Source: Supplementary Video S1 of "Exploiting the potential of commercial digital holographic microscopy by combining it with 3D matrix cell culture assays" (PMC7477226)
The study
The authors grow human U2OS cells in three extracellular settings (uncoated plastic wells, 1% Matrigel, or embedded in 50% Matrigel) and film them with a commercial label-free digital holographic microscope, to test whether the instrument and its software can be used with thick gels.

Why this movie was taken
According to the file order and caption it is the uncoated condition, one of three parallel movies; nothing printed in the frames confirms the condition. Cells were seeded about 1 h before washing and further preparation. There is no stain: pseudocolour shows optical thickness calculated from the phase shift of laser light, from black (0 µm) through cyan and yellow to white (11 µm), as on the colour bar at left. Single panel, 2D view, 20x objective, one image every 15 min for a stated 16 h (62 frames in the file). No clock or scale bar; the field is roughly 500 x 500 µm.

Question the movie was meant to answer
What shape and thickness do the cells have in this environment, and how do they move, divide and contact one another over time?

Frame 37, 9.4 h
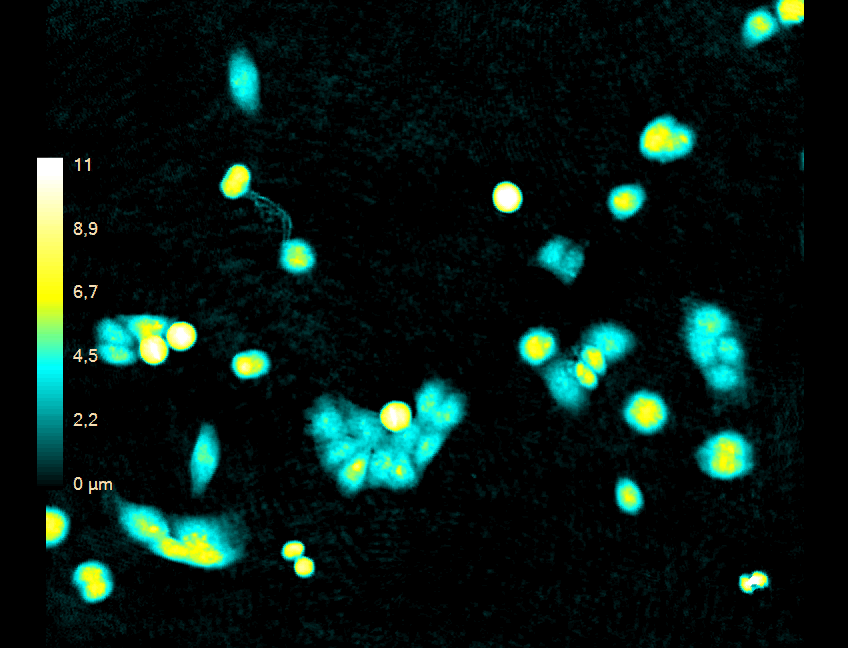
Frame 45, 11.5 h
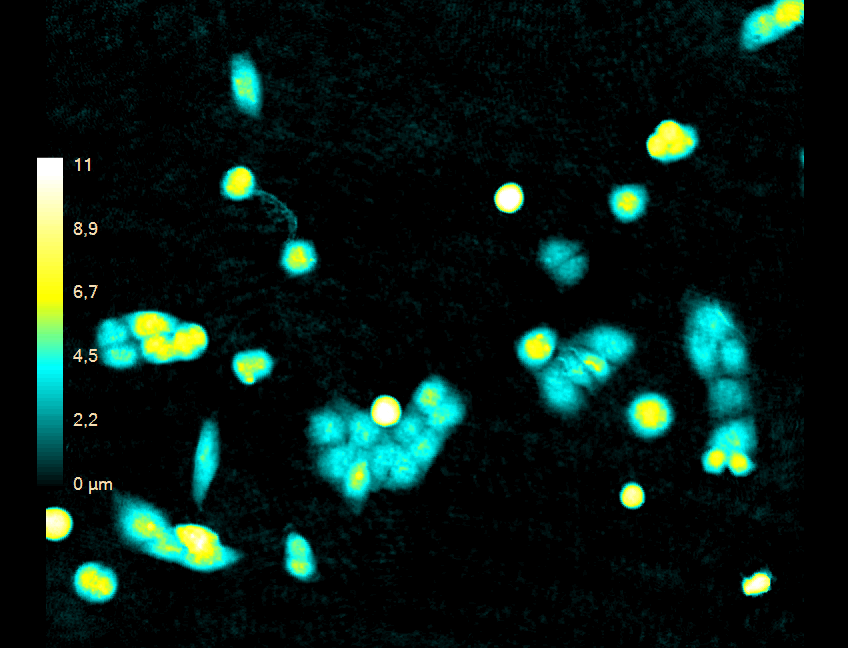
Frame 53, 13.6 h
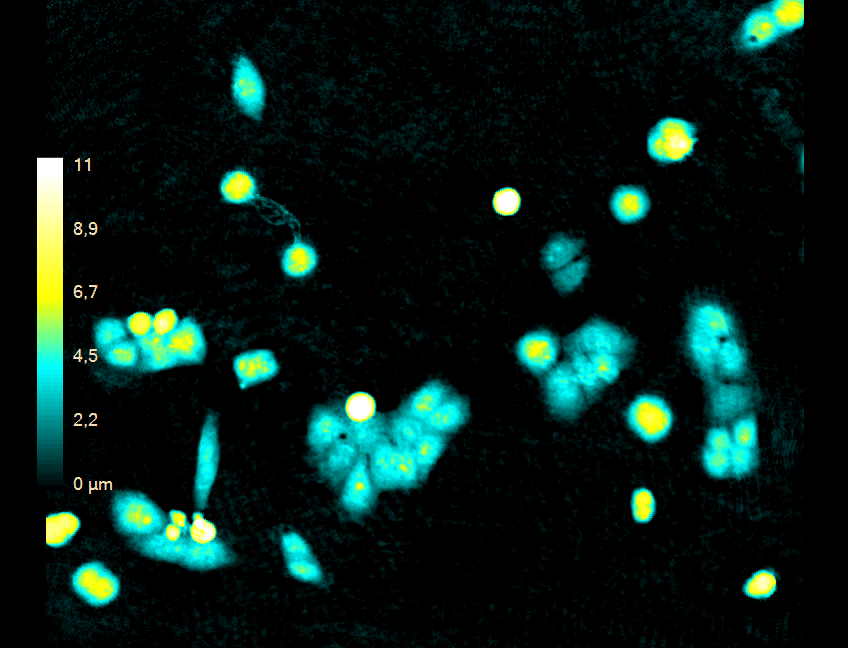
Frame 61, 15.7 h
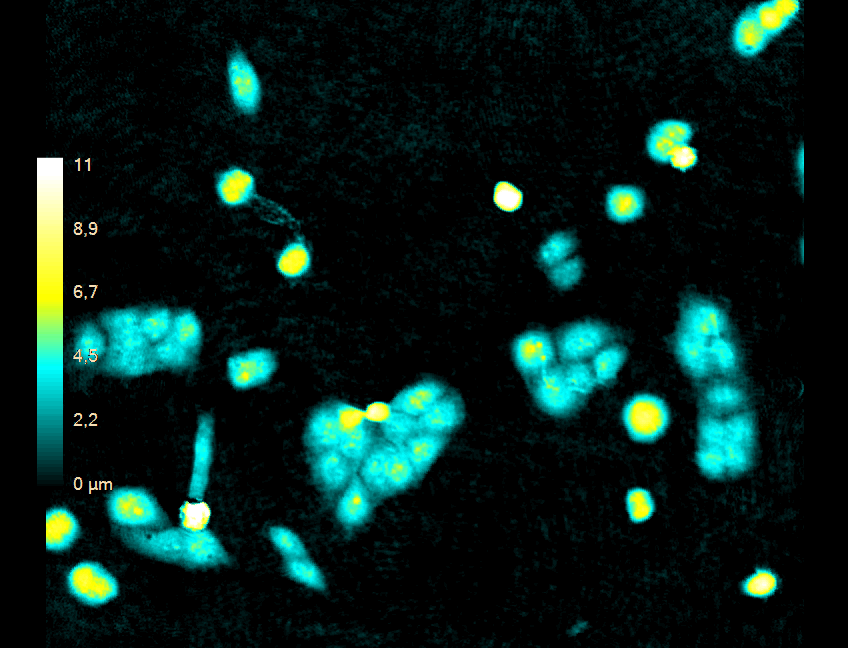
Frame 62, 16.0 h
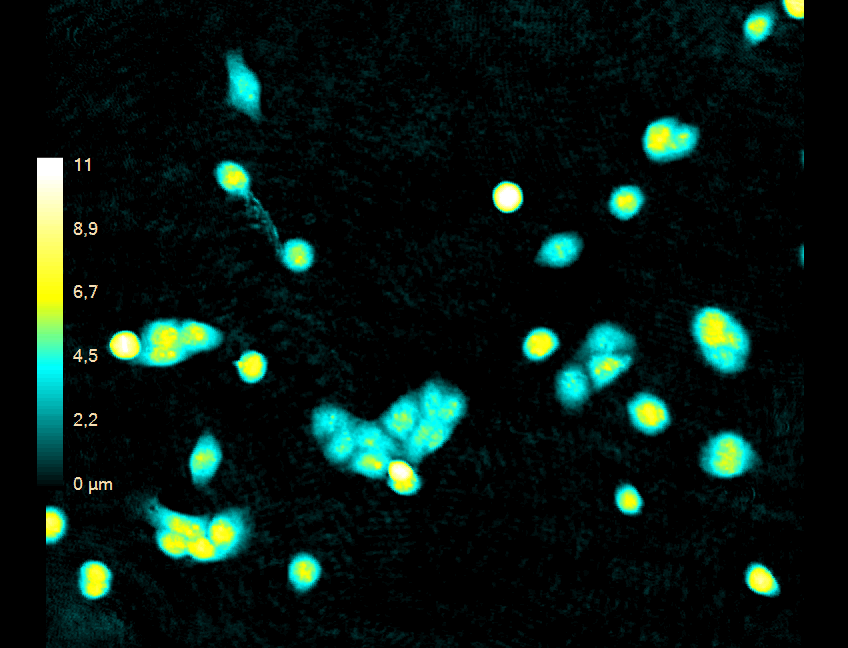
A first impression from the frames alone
The 'apoptotic' cell seems to break into separate spheres and then gather back into one ball. Seen: the cell thickens at 11.3-11.5 h, blebs from 11.8 h and looks split into three or so lobes at 13.6 h. At 14.2 h it is two adjacent spheres, by 14.4 h a bilobed body, and by 15.0-15.7 h one thick rough ball. Established: apoptotic fragments generally do not rejoin, and a blebbing cell that fails cytokinesis can pass through a two-lobed stage and regress. Inference: mitosis with a hyperactive cortex and failed cleavage, or a recovering blebbing cell, fits the reassembly about as well as the simple apoptosis proposed in the notes. The lobes may also have stayed attached by necks too thin to see.

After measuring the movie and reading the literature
Blebbing, probably dying, cell gathers into one ball
One cell bubbles for about two hours, looks split into three round lobes and then gathers into a single thick ball; three other sites in the sister movies also go from many lobes to one or two round bodies, which fits an already described late stage of cell death, although no death marker was used.

What cannot be tested comes first: the movie has no caspase, DNA or membrane-integrity signal, and this cell is followed for only an hour after it becomes a ball. That it is dying, and how its lobes come together, are inferences.

The sequence itself is real. In the lower-left cluster a spread cell contracts (frames 44-45), blebs (46-52), shows three separate thick pieces (53), two near-equal bodies (55) and one ball (57-61). Outline roughness falls from 3.2 to about 1.2. Optical volume is about 3050 um3 as three lobes and 2860-3110 as a ball at 57-60, with dips to 2695 at frame 55 and 2637 at 61; the ball is more than half saturated, so its value is a minimum. The word 'fragments' is doubtful: material about 2.5-2.8 um thick fills part of the gap at frame 53, where frames 52 and 55 read zero. That is a thin neck or a shifting neighbour.

The first reader rated failed division or recovery about equal to death. I put death at 0.78. This cell had no smooth round stage before blebbing and did not respread. In the three parallel movies I found six sites with prolonged lobed blebbing. Four go from many lobes to one or two rounder bodies and none of those respreads. The match is not complete. Only the S1 cell ends as a single ball without clear loss; the S3 middle cell becomes one ball and then two bodies; another S3 cell shrinks to a small remnant; one S3 cluster leaves scattered fragments. So one lasting ball is 1 of 6, not a rule.

Evidence for the rivals also exists. A dividing S2 cell blebs for a frame and is flat within 45 minutes; a dividing S1 cell with protrusions respreads; and three of the six sites bleb after a division, a three-way cleavage or a long round stage. Blebs therefore do not prove death, and division trouble can precede it. One normal-looking S1 division stays thick and two-lobed for hours, so staying round is weak evidence by itself.

The source paper shows the final ball unmarked in Fig 1a and does not discuss it; Fig 2, Supplementary Figs S1-S2 and the legends add nothing on it. A labelled quantitative phase study already states that, after blebbing, apoptotic bodies fuse in medium into a post-apoptotic body (PMC6994697). What remains is a handful of unlabelled U2OS examples.

Verdict: observation confirmed, death most likely, mechanism untested, little new.

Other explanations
1. Mitosis with hyperactive cortex and failed cleavage (0.07). For: near-equal doublet at frame 55 becoming one ball; in 3 of the 6 sites (S2, S3 pair, S3 middle) blebbing follows a division, aberrant cleavage or a long round stage; the S3 middle cell also becomes one ball. Against: S1 shows no round plateau before blebbing; three unequal lobes precede the doublet; bleb-associated divisions seen last only a few frames; clean divisions measured have at most two lobes and the S3 one is flat by frame 19 after rounding at 15-16. The other measured division (S1 lower left) stayed thick and two-lobed for hours, so failure to flatten alone does not separate death from division.

2. Living cell that recovers (0.09). For: no clear loss of volume; brief blebbing with recovery occurs in the same set; the S3 lower-left cell has blob-like material at frames 1-8 and later divides. Against: 2 h of blebbing, and no respreading by the end. Follow-up of 1 h does not exclude it.

3. True detachment then re-fusion, within death (0.04). For: PMC6994697 says apoptotic bodies fuse in medium. Against: thin material lies in the frame 53 gap.

4. Display or phase artefact (0.02). Phase holes occur elsewhere (S1 lower right 35-36; S3 left 26-30), but the target lobes are coherent over frames and similar events recur.

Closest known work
Nearest, opened: PMC6994697, label-free quantitative phase dynamics of apoptosis. Same: area loss, rounding, blebbing ('dance of death'), and the statement that apoptotic bodies fuse in culture medium into a post-apoptotic body that later cracks in secondary necrosis. Differs: drug-treated prostate lines with caspase and PI labels; here untreated, unlabelled U2OS. Left as new: only these example cells in another line.

PMC2363987 (opened): blebbing stage without much volume loss, then a stage with blebbing ceased and cells shrunken or in apoptotic bodies; no regathering in the passages read.

PMC5216131 (opened): blebbing then ballooning with DFNA5, small bodies without it. PMC6288192 (opened) disputes that in T cells and monocytes.

PMC10329692 (search abstract only): neuronal cells can recover from profound blebbing; supports keeping rival 2. PMC12401683, PMC9047449, PMC8413278: seen only as search results.

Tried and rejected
- First volume run (5 um threshold, box cut off the cell at 56-61) replaced by a check.
- Mass balance from before blebbing rejected: neighbours exceed the threshold.
- Neighbour thickness in a check was measured at a wrong place; replaced by the gap-zone test in a check.
- Automatic census of irregular thick objects missed the S3 middle cell, found by eye, and flagged non-events (a four-cell cluster, ordinary divisions, the phase-error cell). The 6 sites are therefore a hand-checked list, not an exhaustive count.
- My first claim that regathering is an ordinary stage in these cultures was narrowed: 4 of 6 sites, and 1 of 6 for one lasting ball.
- Linking the cell to the large parent that divides at 15-17: daughter not traceable through the cluster, so not claimed.
- Lower-right S1 cell set aside for phase errors.
- Third and fourth control boxes in a check did not isolate one dividing cell and are ignored.

